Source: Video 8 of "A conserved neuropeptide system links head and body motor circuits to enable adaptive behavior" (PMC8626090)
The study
The authors change the level of the neuropeptide gene nlp-12 (related to mammalian cholecystokinin) and of two candidate receptor genes, ckr-1 and ckr-2, in the nematode Caenorhabditis elegans, and measure how the animals bend and turn as they crawl.

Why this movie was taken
It illustrates how body bending was measured. One worm that overexpresses nlp-12 (extra wild-type genomic sequence) is tracked with WormLab software. Behavioural assays generally used one-day-old adults on agar plates with a thin lawn of OP50 bacteria, recorded with a camera without fluorescence. It is a single grey panel; the coloured outline, midline, number tag and end and mid-body markers are software overlays, not labels in the animal. The paper does not explain the overlay colours or say which end marker is the head. The software uses head, mid-body and tail points for the bending angle and the centroid for bend amplitude. The caption calls it a 20-s video sped up 4×; no clock or scale bar is shown.

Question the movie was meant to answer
What body postures and what path does a worm overexpressing nlp-12 make as it moves, and can software follow them?

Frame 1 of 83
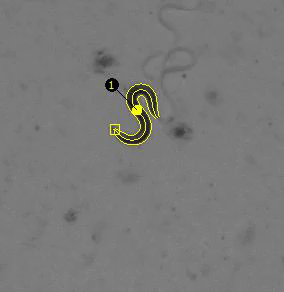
The worm crawls by passing bends along its body: body-wall muscle shortens on one side while the opposite side relaxes, and the elastic cuticle, lying on its flank on agar, turns this into thrust. In C. elegans generally, cholinergic motor neurons excite muscle on one side and, through GABA neurons, inhibit the other, while stretch feedback helps carry each bend along the body. Earlier work places NLP-12 mainly in DVA, a stretch-sensitive tail interneuron whose process runs the body length, so the peptide can tune bend depth through CKR-1 and CKR-2. This animal carries extra nlp-12, and the experiment asks how that excess reshapes posture and path.

The worm is now strongly bent, with two deep opposing curves forming a tight S. One half is folded almost into a hairpin, so muscle on opposite sides must be shortened in the two halves. That is deeper than the shallow sinusoid typical of wild-type forward crawling, and fits excess NLP-12 signalling, although one posture cannot prove the cause. Looping, self-crossing grooves in the lawn nearby record winding travel, probably by this animal. They approach the unboxed end, so the boxed end may be leading, but a still frame shows neither direction nor which end is the head.

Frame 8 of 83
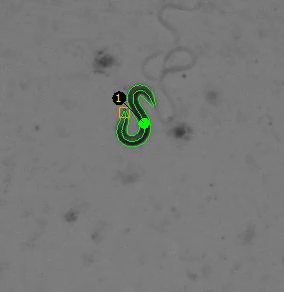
The worm is crawling with its boxed end in front, and the thrust comes from bends that stay almost fixed on the agar while the body slides through them. The mid-body has moved from between the two curves toward the front one, and the thin trailing tip is drawn back around the hairpin along the path the body already took. Relative to the body, each bend is therefore travelling toward the trailing end. This supports the earlier guess about the leading end. The finely tapered trailing tip looks like a tail, so this is probably forward crawling.

The leading end first keeps curling in the same direction, turning a J into a deep U, but by the end of the interval the neck runs almost straight beside the rear half of the body. Muscle on the inner side of the neck has probably stopped shortening further, and the strongest shortening now lies behind it, in the bottom of the U. NLP-12 acting through CKR-1 on head motor neurons such as SMD could have deepened this bend, though an ordinary steep turn would look similar.

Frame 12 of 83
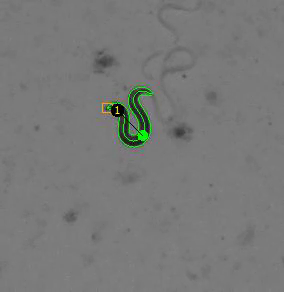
The worm has switched its head bend to the other side, ending the curl alongside its own body without closing a loop. The leading end first pushed straight on beside the trailing half of the body, then turned sharply outward, so muscle on the side that had been stretched must now be shortening there. If the 83 frames span the 20 s, this took about a second. In C. elegans generally, dorsal and ventral head motor neurons such as SMD and RMD alternate to swing the head. Here excess NLP-12 has evidently not locked the head on one side, though it may make each swing deeper.

The earlier U stays almost in place on the agar and remains deep while the mid-body slides into it, so the bend is passed backward largely undamped. The tail continues around the old hairpin and leaves a fresh faint groove behind it, strengthening the case for forward crawling and for this worm having made at least the nearest winding tracks.

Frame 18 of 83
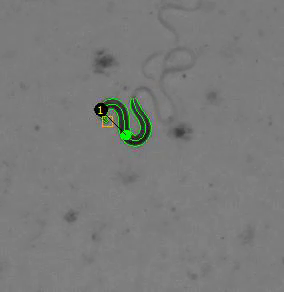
The worm is deepening the new head bend into a second near-U, opposite in direction to the one behind it, while forward thrust continues. The leading end swings from pointing outward to curling back toward its own front half, so muscle on the inner side of this hook has probably kept shortening well past a shallow steering swing. Deep bending has therefore now occurred on both sides in turn, which argues against a fixed one-sided bias and fits excess NLP-12 raising bend depth while left-right alternation is preserved. That excitation through CKR-1 on SMD causes this remains a guess.

The mid-body has slid around the bottom of the older U, which holds its place on the agar and now bends the rear half. The tail has left the old hairpin and straightened, leaving a matching groove, so that bend has run off the tail. The body has advanced about a fifth of its length in this interval, but much of that travel goes into winding rather than distance.

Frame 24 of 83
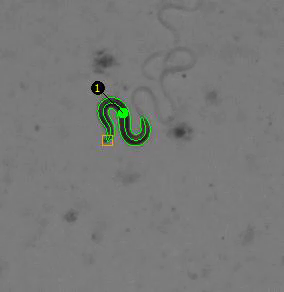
The worm has switched its head bend again, so left-right alternation continues after a very deep swing. The head first curled in until its tip pointed at its own mid-body. It then swung away before closing a loop, and the neck now curves gently the opposite way, so muscle on the previously stretched side of the neck is probably shortening. If the 83 frames span the 20 s, this comes about three seconds after the last switch. Deep swings therefore do not stop the head oscillation. Deeper swings are what extra nlp-12 produces in other work, where overexpressing worms on food bent with roughly threefold the normal amplitude (PMC4148232).

The hook made by the head has become a full U around the front half, and the mid-body is climbing into it. The older U still holds its place on the agar and now bends the rear, with the tail drawn down into it. Both bends thus pass backward with little loss of depth. Motor neuron coupling and stretch feedback probably carry them, with DVA a possible contributor.

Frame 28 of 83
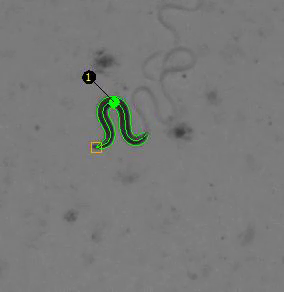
The worm is building the next head bend toward the side opposite the last one. Muscle on the new inner side of the neck is probably shortening more strongly as the opposite side relaxes, turning the gentle curve into roughly a right-angle bend that points the head away from its own body. This is the same side as the older U, so the deep bends still alternate. The new bend is shallower than the previous ones so far, and it may not have peaked.

The front U holds its place on the agar while the mid-body slides up to its crest. Deep shortening has thus passed from the neck to the middle of the body with little loss. The tail is sliding out of the older U, leaving only a short hook at the rear. Coordinated forward propulsion therefore persists despite the exaggerated posture, consistent with excess NLP-12 modulating bend depth rather than disrupting the rhythm, though this movie cannot isolate the peptide's effect.

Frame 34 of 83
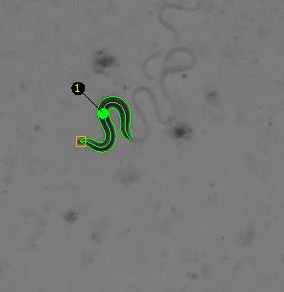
The worm has carried the latest head bend past a right angle and is now beginning to reverse it. Muscle on the inner side of the neck probably kept shortening until the head hooked back toward its own front half. The tip has since swung outward again, leaving a slight counter-curve just behind the head. This bend had not peaked in the last note, but it still opened short of the near-hairpins seen earlier. Swing depth therefore varies within one animal under constant nlp-12 overexpression, perhaps through moment-to-moment changes in peptide release or in head motor neuron drive, though ordinary steering variation could do the same. Left-right alternation continues, nearly three seconds after the last switch if the 83 frames span 20 s.

The mid-body has passed over the crest of the front U, which holds its place on the agar and now bends the rear half with little loss of depth. The tail has slid out of the older U and nearly straightened, leaving its groove behind, so that bend too has run off the body, and forward crawling continues.

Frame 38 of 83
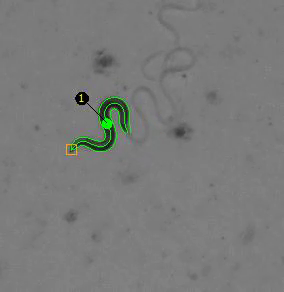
The worm is turning its latest head reversal into a new bend, so left-right alternation continues for another half-cycle. The slight counter-curve behind the head has grown steadily into a clear arch, and the head now points obliquely away from its own body. Muscle on the inner side of that arch is probably shortening as the opposite side relaxes, about a second after the switch if 83 frames span 20 s. The swing is still moderate and may not have peaked.

The shallower bend before it holds its place on the agar and now shapes the front half, while the mid-body slides out of the older U toward it. Because that bend turned less sharply, the head is extending into fresh lawn rather than folding back, so more of each stroke becomes distance. Bend depth thus seems to help set how winding the path is. The U around the rear stays deep as the tail is drawn up toward it, so strong bending persists to the rear, consistent with excess NLP-12 but not proof of it.

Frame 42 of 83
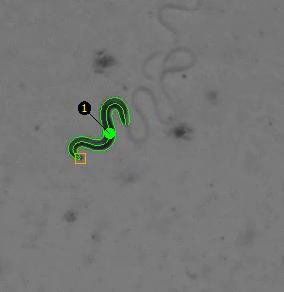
The worm is deepening its newest head bend into a strong hook, so the shallower swing before it did not mark a lasting fall in bend depth. The head first pointed obliquely outward, then turned past perpendicular, and its tip now curls back beneath its own front half. Muscle on the inner side of the neck has probably kept shortening throughout, for about a second if 83 frames span 20 s.

This hook lies on the same side as the rear U, with the shallower bend between them on the opposite side. Because these successive bends are unequal, the head is steering toward the deeper side, returning the path to winding after its brief stretch outward. Excess NLP-12 could be prolonging head motor neuron drive here, perhaps through CKR-1 on SMD, but an ordinary steep turn remains possible.

The mid-body is sliding into the shallower bend and the tail is rising toward the crest of the rear U, so forward crawling continues.

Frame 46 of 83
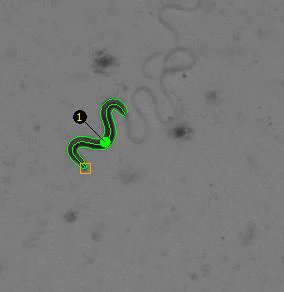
The worm has stopped tightening its newest head hook and is pushing its head straight out of it, so the neck drive that built the bend is probably fading. The tip keeps nearly the same oblique heading back beneath its own front half, while a straight length of neck grows behind it and the curve stays on the agar. Strongest shortening has therefore shifted rearward along the body, leaving muscle on the two sides of the neck nearly balanced. No counter-bend is visible yet, so this could be either the approach to a reversal or a pause within the same swing.

The hook so far turns well past a right angle, about 140°, but short of the earliest near-hairpins, again showing variable depth under constant overexpression. The mid-body has reached the corner of the intervening bend, which remains about a right angle, while the tail draws up around the rear U. The wave thus passes backward in order, consistent with NLP-12 modulating depth while rhythm and propulsion persist.

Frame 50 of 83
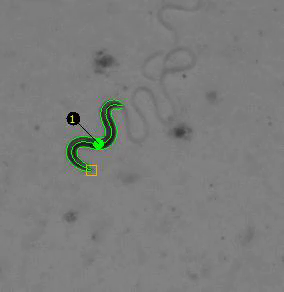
The worm has renewed the same-sided head bend instead of reversing it, deepening the hook into nearly a full U. The head pushed on nearly straight, its tip dipped slightly outward, then it curled back beneath the front half within about half a second, if 83 frames span 20 s. Muscle on the inner side of the neck has probably shortened again, so the straightening was a pause within one swing. The small outward dip may be a brief foraging movement of the nose superimposed on the slower body bend, perhaps driven by head motor neurons such as RMD. Excess NLP-12 could favour this second push by prolonging SMD drive through CKR-1, but an ordinary steering correction would look alike.

The mid-body has passed the corner of the intervening bend and entered the arm leading to the new U. The tail has been drawn up to the crest of the rear U, leaving only a short hook, so backward wave travel and forward crawling continue.

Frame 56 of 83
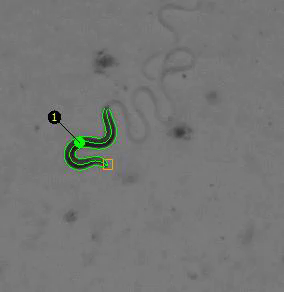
The worm has finally reversed its head bend, ending an unusually long swing to one side. The head kept curling until the hook became a full U, with its tip slanting slightly back toward its own front half. The neck then arched the other way and the tip turned outward, so muscle on the previously stretched side is probably now shortening there. If 83 frames span 20 s, this swing lasted about five seconds, against about three for each of the two before it. Prolonged head motor neuron drive, perhaps through CKR-1 on SMD, could thus deepen a bend by delaying the switch. A single deliberate steering turn could do the same, and slower crawling explains part of the delay: the body advanced about half its length during this swing, against a third in the earlier ones.

The mid-body has slid into the start of the new U, which holds its place on the agar. The intervening right-angle bend now shapes the rear half, still undamped. The tail has left the old rear U and straightened, leaving a matching groove, so forward crawling continues along a folded path.

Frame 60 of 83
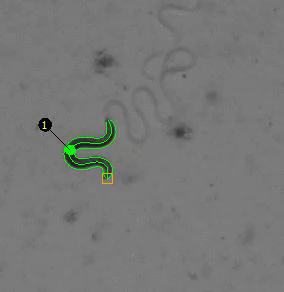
The worm is converting its delayed head reversal into a strong bend to the new side, so the long swing was a postponed switch rather than a lost rhythm. The slight outward turn of the tip becomes roughly a right angle within about a second (if 83 frames span 20 s), most of it in the first half. Muscle on the newly inner side of the neck is probably shortening quickly while the opposite side relaxes. Once the switch came, the new swing built promptly, so if excess NLP-12 prolonged drive to the previous side, it did not prevent the opposing motor neurons from taking over. This bend may not have peaked.

The mid-body has slid to the crest of the full U, which holds its place on the agar and stays deep. The tail is being drawn into the rear right-angle bend, leaving its groove behind. Three alternating bends thus share the body, and forward crawling continues, with the head now leading away from the folded path.

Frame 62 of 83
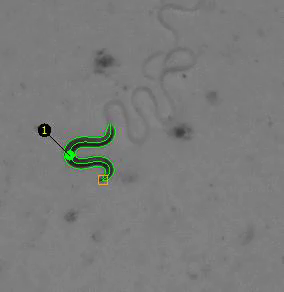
The worm is still deepening its new head bend, so the right angle in the last note was not the peak. Within about half a second, if 83 frames span 20 s, the head swings past perpendicular and its tip hooks back beneath its own front half. Muscle on the inner side of the neck is therefore probably still shortening, driven by the head motor neurons that took over after the long opposite swing. The head, which had been leading away from the folded path, is now starting to add another fold. A deep bend on this side so soon after one on the other again fits excess NLP-12 raising bend depth on both sides, though a normal steep turn could look the same.

The mid-body has just slid past the crest of the full U, which holds its place and depth on the agar, while the tail is drawn further into the rear bend. Forward crawling thus continues.

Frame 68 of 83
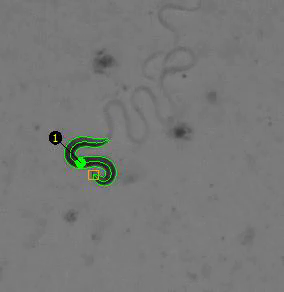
The worm is driving this head bend past a full U into a closing curl, one of the deepest swings in the movie. The head turns steadily, first pointing back beneath the front half and then tipping inward until it aims at the worm's own mid-body. Muscle on the inner side of the neck has probably kept shortening for about three seconds since the last switch, if 83 frames span 20 s, about as long as a whole early swing. Since the preceding long swing went to the opposite side, very deep bending is again not confined to one side. This fits excess NLP-12 strengthening head motor neuron drive, perhaps through CKR-1 on SMD, though a deliberate tight turn could look alike. The head has not touched the body or reversed.

The mid-body has slid out of the older U, which stays deep and now bends the rear half. The tail has left the right-angle bend and nearly straightened. Forward crawling therefore continues, but the head is heading back toward the body, so this stroke adds little net distance.

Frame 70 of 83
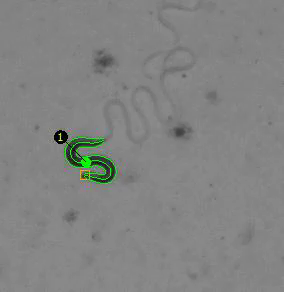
The worm has stopped tightening its closing curl and is opening it before the head reaches the mid-body. The neck, curled inward at the last note, now extends almost straight, and the head points back beneath the front half, nearly parallel to it. Muscle on the inner side of the neck has probably relaxed as strongest shortening passes rearward into the U, which stays deep. This takes about half a second, if 83 frames span 20 s.

It could be the start of the next reversal, but no clear counter-bend is visible, and an earlier straightening like this was followed by renewed bending to the same side. If excess NLP-12 is sustaining the head drive, that drive still fades before the body closes a loop.

The mid-body slides from between the two bends into the arm leading to the front U, and the straight tail is drawn toward the rear U. Forward crawling thus continues while the head doubles back.

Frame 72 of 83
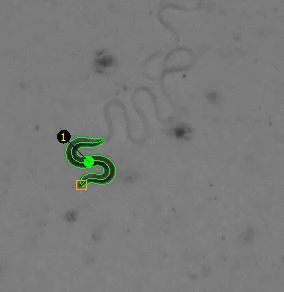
The worm has now reversed its head bend, so the straightening in the last note was the start of a switch rather than a pause before more curling. The tip swings from lying parallel to the front half to pointing obliquely away from it, and a clear counter-bend arches the neck just behind. Muscle on the previously stretched side is therefore probably shortening there. The turn is larger than the small outward dip that preceded renewed same-sided bending earlier, though it could still be brief.

If 83 frames span 20 s, this swing lasted nearly four seconds, shorter than the five-second one before it but longer than the early swings. The body nevertheless advanced about a third of its length, much as in the early swings, so slower crawling can account for the extra time without any delayed switch. Excess NLP-12 need not have held the head on this side longer.

The mid-body and tail slide forward only slightly while both deep bends keep their places, so most of this change is made by head and neck muscle.

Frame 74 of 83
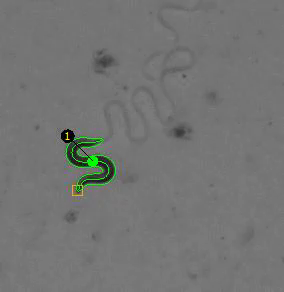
The worm is committing to its new head bend: the counter-bend has sharpened to roughly a right angle at the tip, so the reversal in the last note was not a brief outward dip. The tip swings from pointing obliquely outward to pointing almost directly away from the front half. Muscle on the newly inner side of the neck is probably shortening further as the opposite side relaxes.

If 83 frames span 20 s, this takes about half a second, much like the build-up after the earlier five-second swing to the other side. A prompt new bend has thus followed a long swing in both directions, so whatever lengthened those swings did not block the opposing head motor neurons from taking over. If excess NLP-12 strengthens their drive, it does so without stopping the exchange between sides, but two examples without a control leave this a guess.

The mid-body slides slightly toward the front U and the tail barely advances, while both deep bends keep their places. Forward crawling continues slowly, and this bend may not have peaked.

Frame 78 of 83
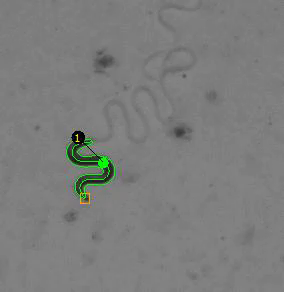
The worm is deepening its new head bend past a right angle and has picked up forward speed, so the last note was right that this bend had not peaked. The head swings from pointing almost directly away from the front half to angling back beneath it. Muscle on the inner side of the neck is therefore probably still shortening, about a second and a half into this swing if 83 frames span 20 s. So far the bend is a moderate hook, well short of the preceding curl.

The mid-body slides into the front U and the tail is drawn along the rear arm, leaving its groove behind. Most of this advance comes in the second half of the interval, after the slow progress during the reversal. Both Us keep their place and depth on the agar, so thrust along the body can rise without the bends flattening. This again fits excess NLP-12 raising bend depth while propulsion persists, although the slow-then-fast crawl may be ordinary speed variation.

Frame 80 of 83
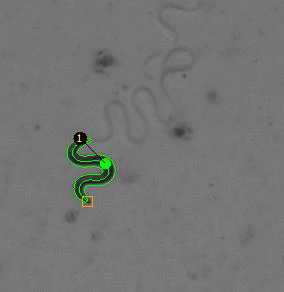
The worm is carrying its head forward out of the moderate hook with little further tightening, so drive to the inner-side neck muscle may be levelling off. The tip keeps much the same oblique heading beneath the front half while a little more neck follows it around the bend. No counter-bend has formed. An earlier pause like this was followed by renewed same-sided bending, so this could be either the peak or a lull.

The mid-body slides only a few percent of a body length further into the front U, and the tail is drawn along the rear arm by a similar amount, so the quickened crawling in the last note does not appear to have lasted. Both Us hold their place and depth on the agar. Bend depth is thus maintained as progress slows, consistent with excess NLP-12 affecting posture without a matching change in speed, although half a second (if 83 frames span 20 s) is too short to separate the two.

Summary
The worm crawls forward by alternately shortening body-wall muscle on its two sides and passing each bend from head to tail. The head sets each new bend; the rest of the body slides through it while it stays nearly fixed on the agar. In C. elegans generally, motor neurons and stretch feedback carry these waves, and NLP-12, mainly from DVA, tunes their depth.

Times assume the 83 frames span 20 s, with about two distinct images per second. The head switched sides at about 2.5, 5.5, 8, 13 and 17 s. The two complete early swings lasted about three seconds; the next lasted about five, then nearly four. Most bends became deep hooks or Us turning the body through about 160–220°; one (swing at about 5.5–8 s) reached only about 110–135°. At about 16 s the head curled toward the mid-body, then opened without touching. No sustained reversal was seen. The worm travelled nearly two body lengths along its path but ended only about 0.6 of a body length away.

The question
The movie answers its descriptive question clearly, but the role of nlp-12 only partly. The worm alternates deep bends on both sides, forming tight S shapes (frames 1, 50, 68 and 80), and leaves a strongly folded path, recorded by the fresh groove behind the tail (frames 28 to 80). Forward propulsion persists throughout. The outline and midline follow the body even in the tight curl at frame 68, so software can track these postures, although the worm never crossed itself here, which is the harder case: another nlp-12 overexpressor in the same study (Video 1) crosses its own body repeatedly. In the wild-type companion on food (Video 9), the deepest bend at any moment turned about 75° (range about 60–105°), against about 190° here. Earlier work likewise found roughly threefold body-bend amplitude in overexpressors on food, reduced by DVA ablation (PMC4148232). Excess NLP-12 is thus a well-supported cause of the depth, but one animal per genotype without receptor mutants cannot show which receptor acts.

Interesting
1. Late head swings lasted longer (frames 34–72), but crawling also slowed, from about 6% to 4.5% of a body length per half second. Only the five-second swing covered extra distance (about half a body length, against about a third in the others). Swing length may therefore follow crawling speed rather than a delayed switch. Low confidence: four complete swings in one animal. Test: measure swing duration against speed and depth in wild type, overexpressors and ckr-1 or ckr-2 mutants, with SMD calcium imaging.

2. Deep bends reached the rear with little loss, each keeping most of its turning angle from front to rear, and the groove keeps their shape. Coupling or stretch feedback may preserve them, or the groove may simply guide the body. High confidence in the observation, low in the mechanism. Test: compare curvature along the body on soft and firm agar, with and without DVA.

3. The closing curl opened before contact (frames 68–72), whereas older nearby grooves cross themselves and the Video 1 overexpressor closes loops repeatedly. Stopping short is therefore not a fixed limit of head drive in this genotype; it may reflect behavioural state or differences in transgene level between animals. Low confidence, because only two animals can be compared. Test: record many overexpressors for longer on fresh lawns and relate loop frequency to nlp-12 level and to touch sensitivity.

